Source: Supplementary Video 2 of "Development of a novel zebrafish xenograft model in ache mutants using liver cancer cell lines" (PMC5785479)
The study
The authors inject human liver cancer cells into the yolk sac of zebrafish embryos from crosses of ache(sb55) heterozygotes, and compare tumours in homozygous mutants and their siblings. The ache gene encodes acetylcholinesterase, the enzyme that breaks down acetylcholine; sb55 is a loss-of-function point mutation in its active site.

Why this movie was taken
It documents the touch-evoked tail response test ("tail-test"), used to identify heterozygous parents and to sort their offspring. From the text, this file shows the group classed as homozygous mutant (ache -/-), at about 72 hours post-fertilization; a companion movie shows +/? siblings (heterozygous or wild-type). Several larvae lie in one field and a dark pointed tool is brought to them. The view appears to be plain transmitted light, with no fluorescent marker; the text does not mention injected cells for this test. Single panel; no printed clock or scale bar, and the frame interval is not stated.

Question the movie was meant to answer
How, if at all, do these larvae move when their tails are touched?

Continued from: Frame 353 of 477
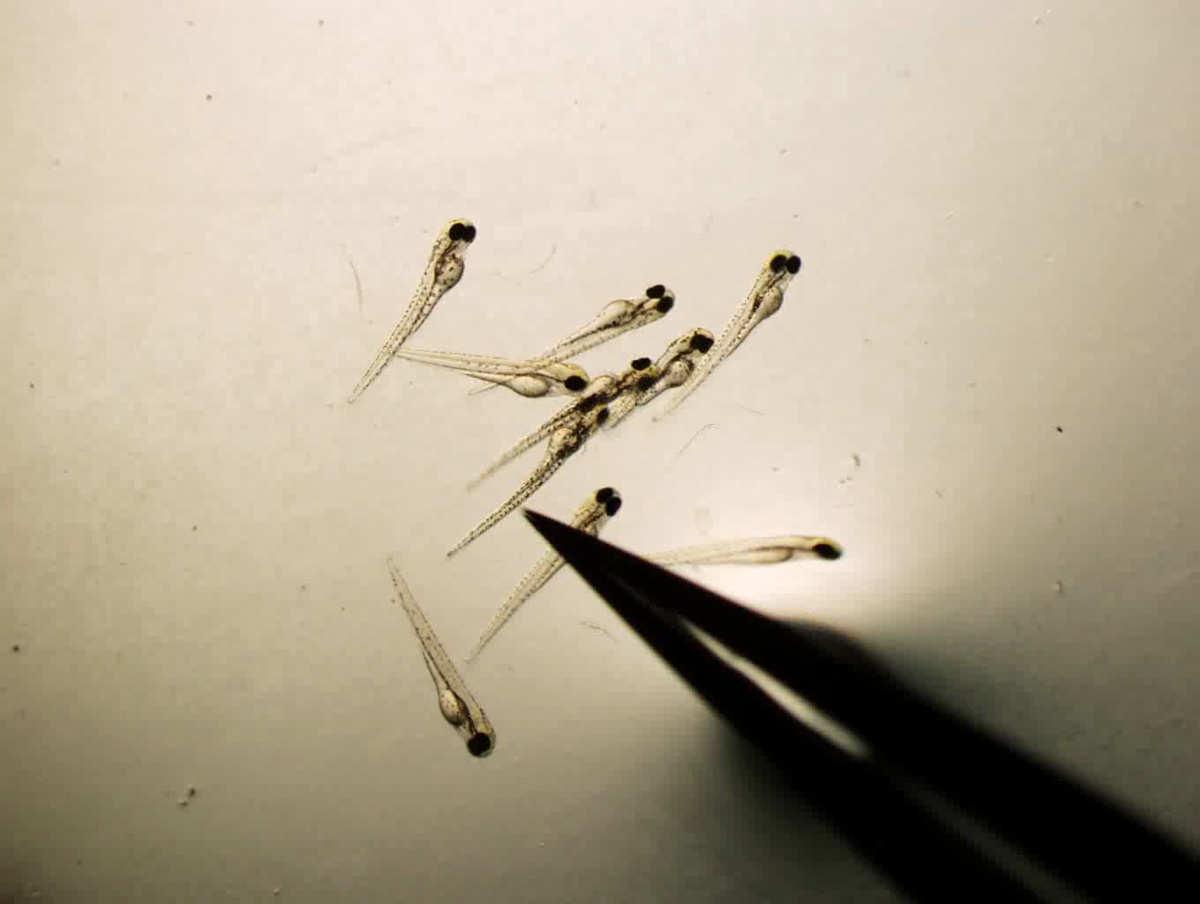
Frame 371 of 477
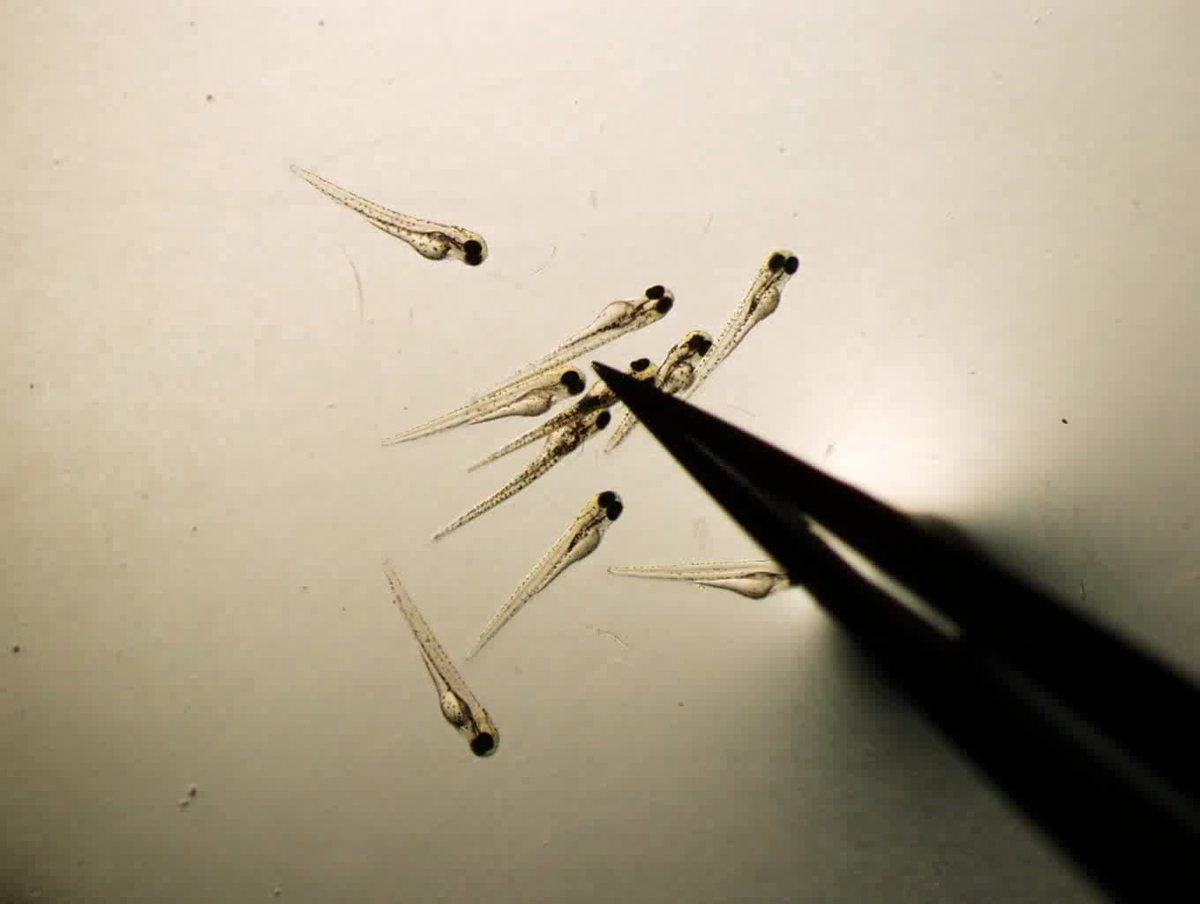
The larvae still do not swim away, even after a contact close to the intended tail test. As the tip reaches the upper left larva's tail, the tail flips upward through about 80 degrees, beyond the tip, while the head shifts only about a tenth of a body length. Because the tail outruns the tip as sampled, a single trunk contraction could have contributed, but a fast flick of the forceps and dragged water would do the same. The larva then holds its new angle without beating its tail, so any contraction was not followed by the opposite side's turn.

The pending trunk contact on the larva between the cluster and the lowest one also fails: it lies straight, its head where it was. The left cluster larva's tail follows the retreating tip down by roughly 30 degrees, which fits drag. The rightmost larva arches as the shaft crosses it and its visible trunk straightens afterwards, again suggesting an imposed bend. The lowest stays put. The tip now overlies the cluster's heads, too recently to judge.

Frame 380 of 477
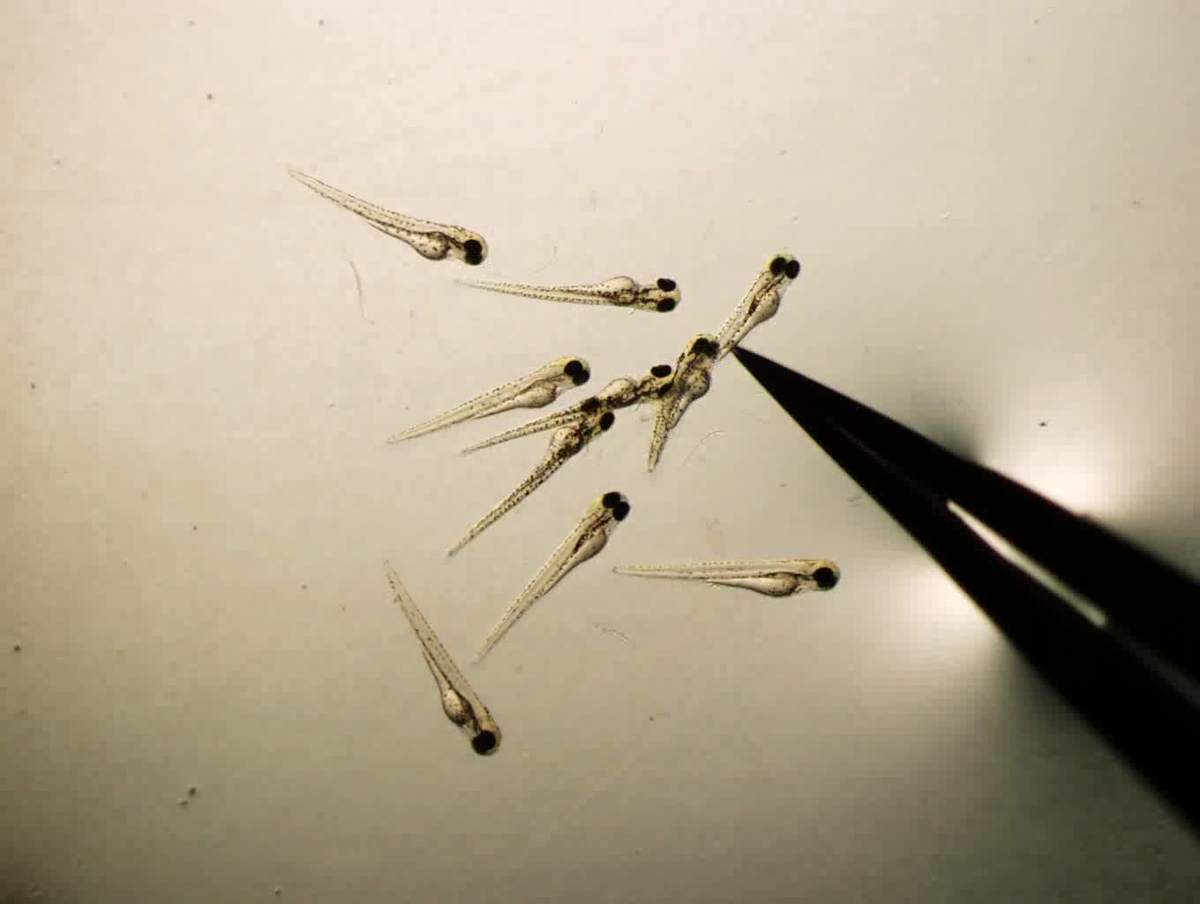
The larvae still do not swim away, and the cluster now answers the pending head contact. After the tip has lingered over their heads and moved off, the animals beneath it lie almost where they were. The largest change among them is the central larva's tail pivoting by less than 20 degrees. If the tip truly touched head skin, this again favours a defect downstream of both sensory inputs, at the synapse or in muscle.

The larva just above them has its tail swept upward through about 40 degrees with the forceps, its head nearly fixed. As they withdraw, the tail slowly drifts back by less than half that angle and stops. Water following the tool, or slack recoil, explains this better than alternating contractions.

The rightmost larva's head bends sharply under the shaft, then levels and straightens on release without swimming, so the bend again looks imposed. The lower larvae stay still. The tip now lies at the upper right larva's tail, too recently to judge.

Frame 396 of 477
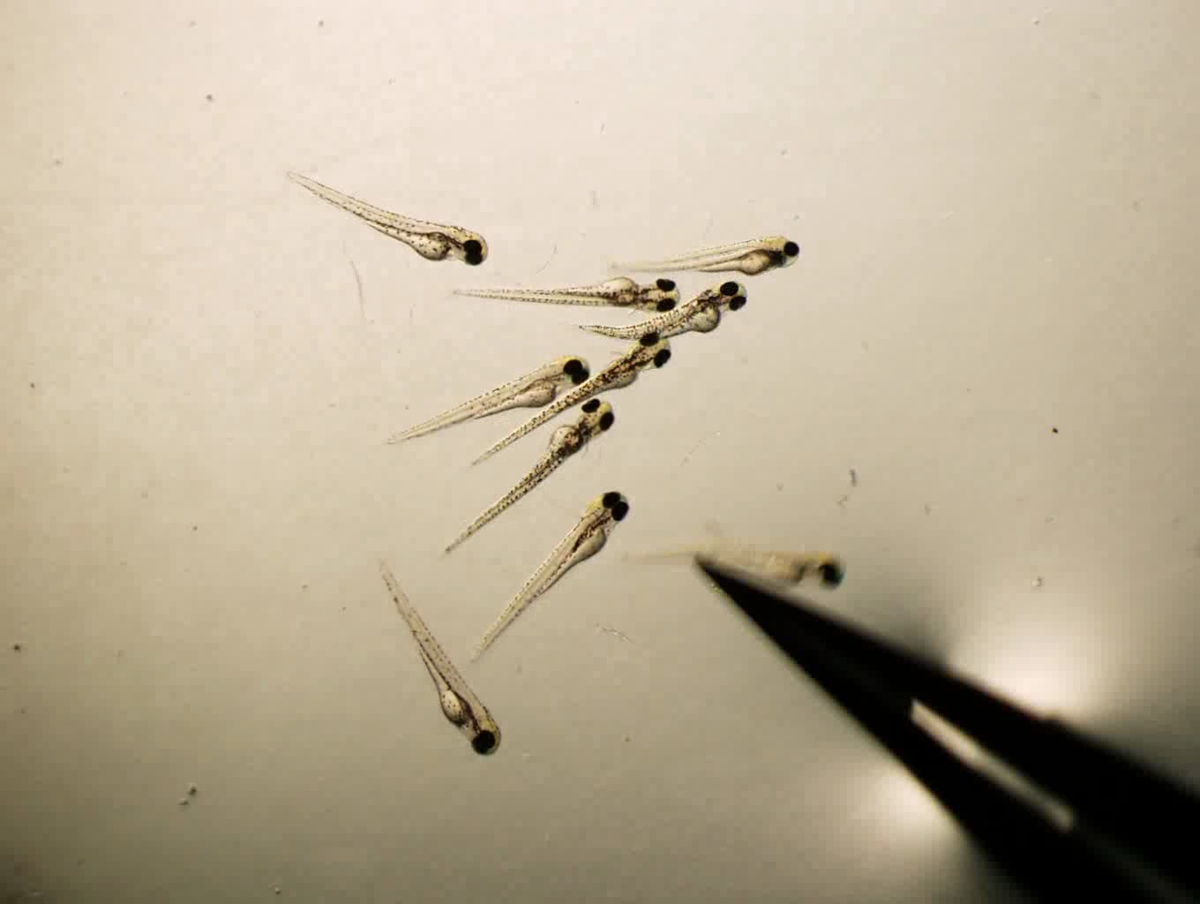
The larvae still do not swim away, although the upper right animal's pending tail contact produces a large turn. As the forceps sweep up, its tail swings through nearly 70 degrees around an almost fixed head and the larva rolls onto its side. Once the tip leaves, the tail slowly sinks back by about 20 degrees and stops, more like water settling or slack recoil than alternating contractions.

The curved larva at the head of the cluster turns abruptly by about 45 degrees and moves roughly a quarter of a body length. The tip lies against its trunk just before, and one image catches the animal blurred at the top of an upward stroke, with the tip against its body, before the forceps drop back. Its neighbour shifts the same way at the same moment. A push therefore explains the move well, and no muscle response is needed. Both then stay put.

The left and lower larvae remain still. The tip now overlies the rightmost larva, blurring its body, too recently to judge.

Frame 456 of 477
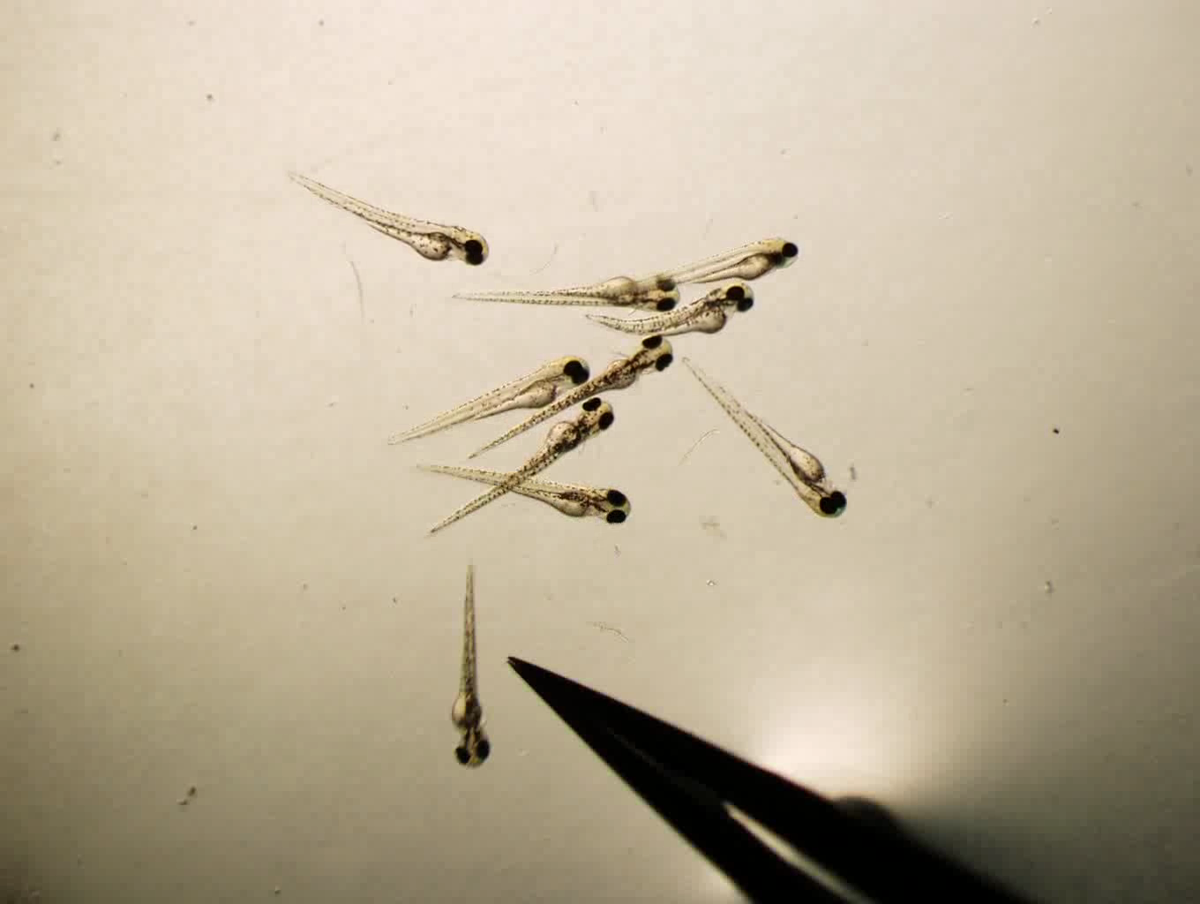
The larvae still do not swim away, and the rightmost one settles its pending contact. Once the tip leaves, it lies some 45 degrees from its earlier angle, its head shifted about a third of a body length. It then holds that pose with a straight trunk while the forceps work elsewhere, so no delayed swim follows.

The larva between the cluster and the lowest one is swung in steps, each timed by the tool. Three upward strokes meet its trunk in turn: the first brings its tail nearly level, and the next two carry it a further 40 degrees or so across its neighbour. Between strokes the tail keeps roughly the angle it was given, and after the last it sinks partway back. Its head barely travels. Repeated direct contact without a bend of its own is close to the intended test, and the result is passive.

The lowest larva is carried one way with an upward stroke, stays put, then shifts back and rolls belly-down as the tip returns beside it. That reversal fits pushing. The upper left larva, away from the tool, remains still.

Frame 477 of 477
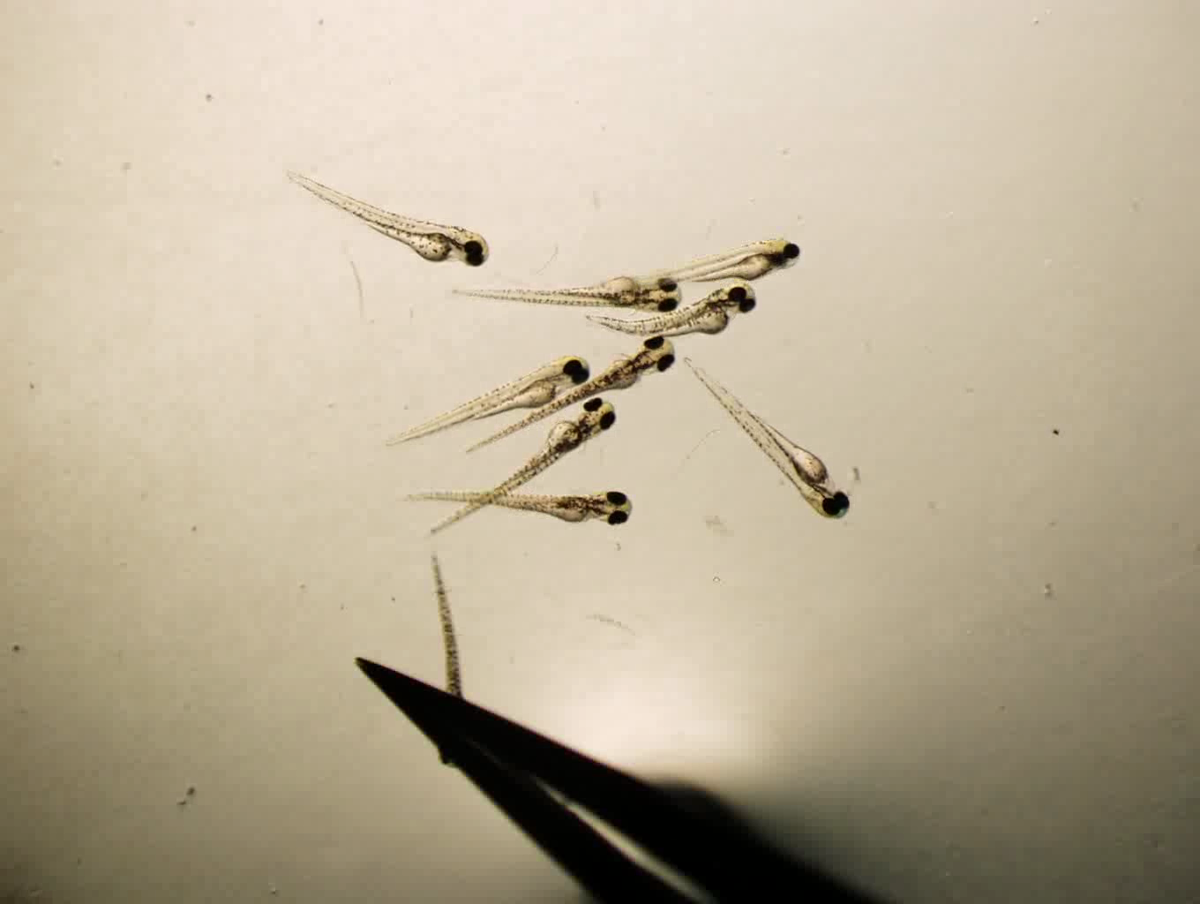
The lowest larva still does not swim away under repeated stimulation at the trunk and tail. As the forceps cross it back and forth, its tail follows the strokes to either side, through about 30 degrees at most, while its head stays near one spot. This alternation is timed by the tool, so it is most simply drag rather than rhythmic motor output. Once, left bent after a stroke, the tail straightens over the next two images while the tip is clear of it, as slack recoil would do. No propulsion follows. At the end its head is hidden beneath the shaft, so that last contact cannot be judged.

The tail of the larva just above settles about 10 degrees further and stops; the others barely move. Across the movie no escape swim appears, as expected for the group classed as ache mutants. The same lowest larva's earlier quick bend suggests that contraction is not wholly lost, so the failure is better described as touch not producing sustained, alternating swimming than as complete paralysis. This alone neither proves genotype nor distinguishes failing synapses, muscle or touch neurons.

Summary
Touch neurons normally drive spinal and hindbrain circuits, motor neurons release acetylcholine onto trunk muscle, and acetylcholinesterase clears it so that the left and right sides can alternate. In other work, ache sb55 mutants progressively lose motility, with fewer receptor clusters on muscle, defective muscle fibres and reduced survival of primary sensory neurons (PMC5187284).

Ten larvae lie at rest in frame 1. From about frame 34, forceps sweep among them, and tails pivot around nearly fixed heads, mostly following the tool. At frame 144 the lowest larva makes one fast, one-sided bend while the forceps are almost still, then stops. The largest displacements, at about frames 164–197, follow strokes and end without swimming. One larva leaves the field between frames 185 and 191, stays near its edge, and ten are again visible by 215. Trunk, tail and head contacts between frames 237 and 477 produce no escape, and bends under the shaft relax on release. By frame 477 the larvae remain loosely grouped, most with straight trunks.

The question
These larvae do not swim away when their tails are touched; nearly all their movement looks like passive displacement. The sibling companion movie makes the contrast plain: five of twelve larvae leave within three frames of the forceps reaching the first (frames 41–44), and none remains in view by frame 84. In this movie, the lowest larva's tail is swept by the tip by frames 267, 327 and 458–477, and the larva above it is swung in three strokes at frames 434–445, all without a following swim. The answer is not complete paralysis, because the frame 144 bend is probably a real contraction, though it came while the forceps lay on a neighbour rather than on that larva. About a third of the frames repeat the one before, mainly in frames 1–67, 179–225 and 254–320, so brief twitches there would be missed. Contact depth and the frame interval are also unknown. The movie supports a failed tail-test response but does not prove genotype.

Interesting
Some larvae retain a single one-sided contraction that does not become swimming. At frame 144 the lowest larva sweeps its tail through a wide arc within one exposure, with the tool sharp and about half a body length away. Confidence is moderate, since a neighbour's tail lay against it and could have recoiled. The swings at frames 248–257, 345 and 363 are weaker candidates, because a fast stroke could explain them. High-speed filming with muscle calcium imaging, with and without a nicotinic blocker, would test it. If confirmed, the deficit lies more in repeating and alternating contractions than in starting one.

Apparent head contact also fails (frames 92, 217 and 380), suggesting a defect shared by trigeminal and tail touch pathways, perhaps at the synapse or in muscle. Confidence is low to moderate, because contact is unproven. Calibrated head and tail touches with motor-nerve recordings, then direct muscle stimulation, would locate the failure.

Larvae change between side-lying and belly-down poses and then usually keep them for a while, so active righting may be missing. Confidence is low: the tool and water flow can roll them, side-lying is common before swim-bladder inflation, and several resting siblings also lie on their sides. Controlled rolling of genotyped mutants and siblings, with eye reflexes scored as a vestibular check, would separate balance from motor failure.

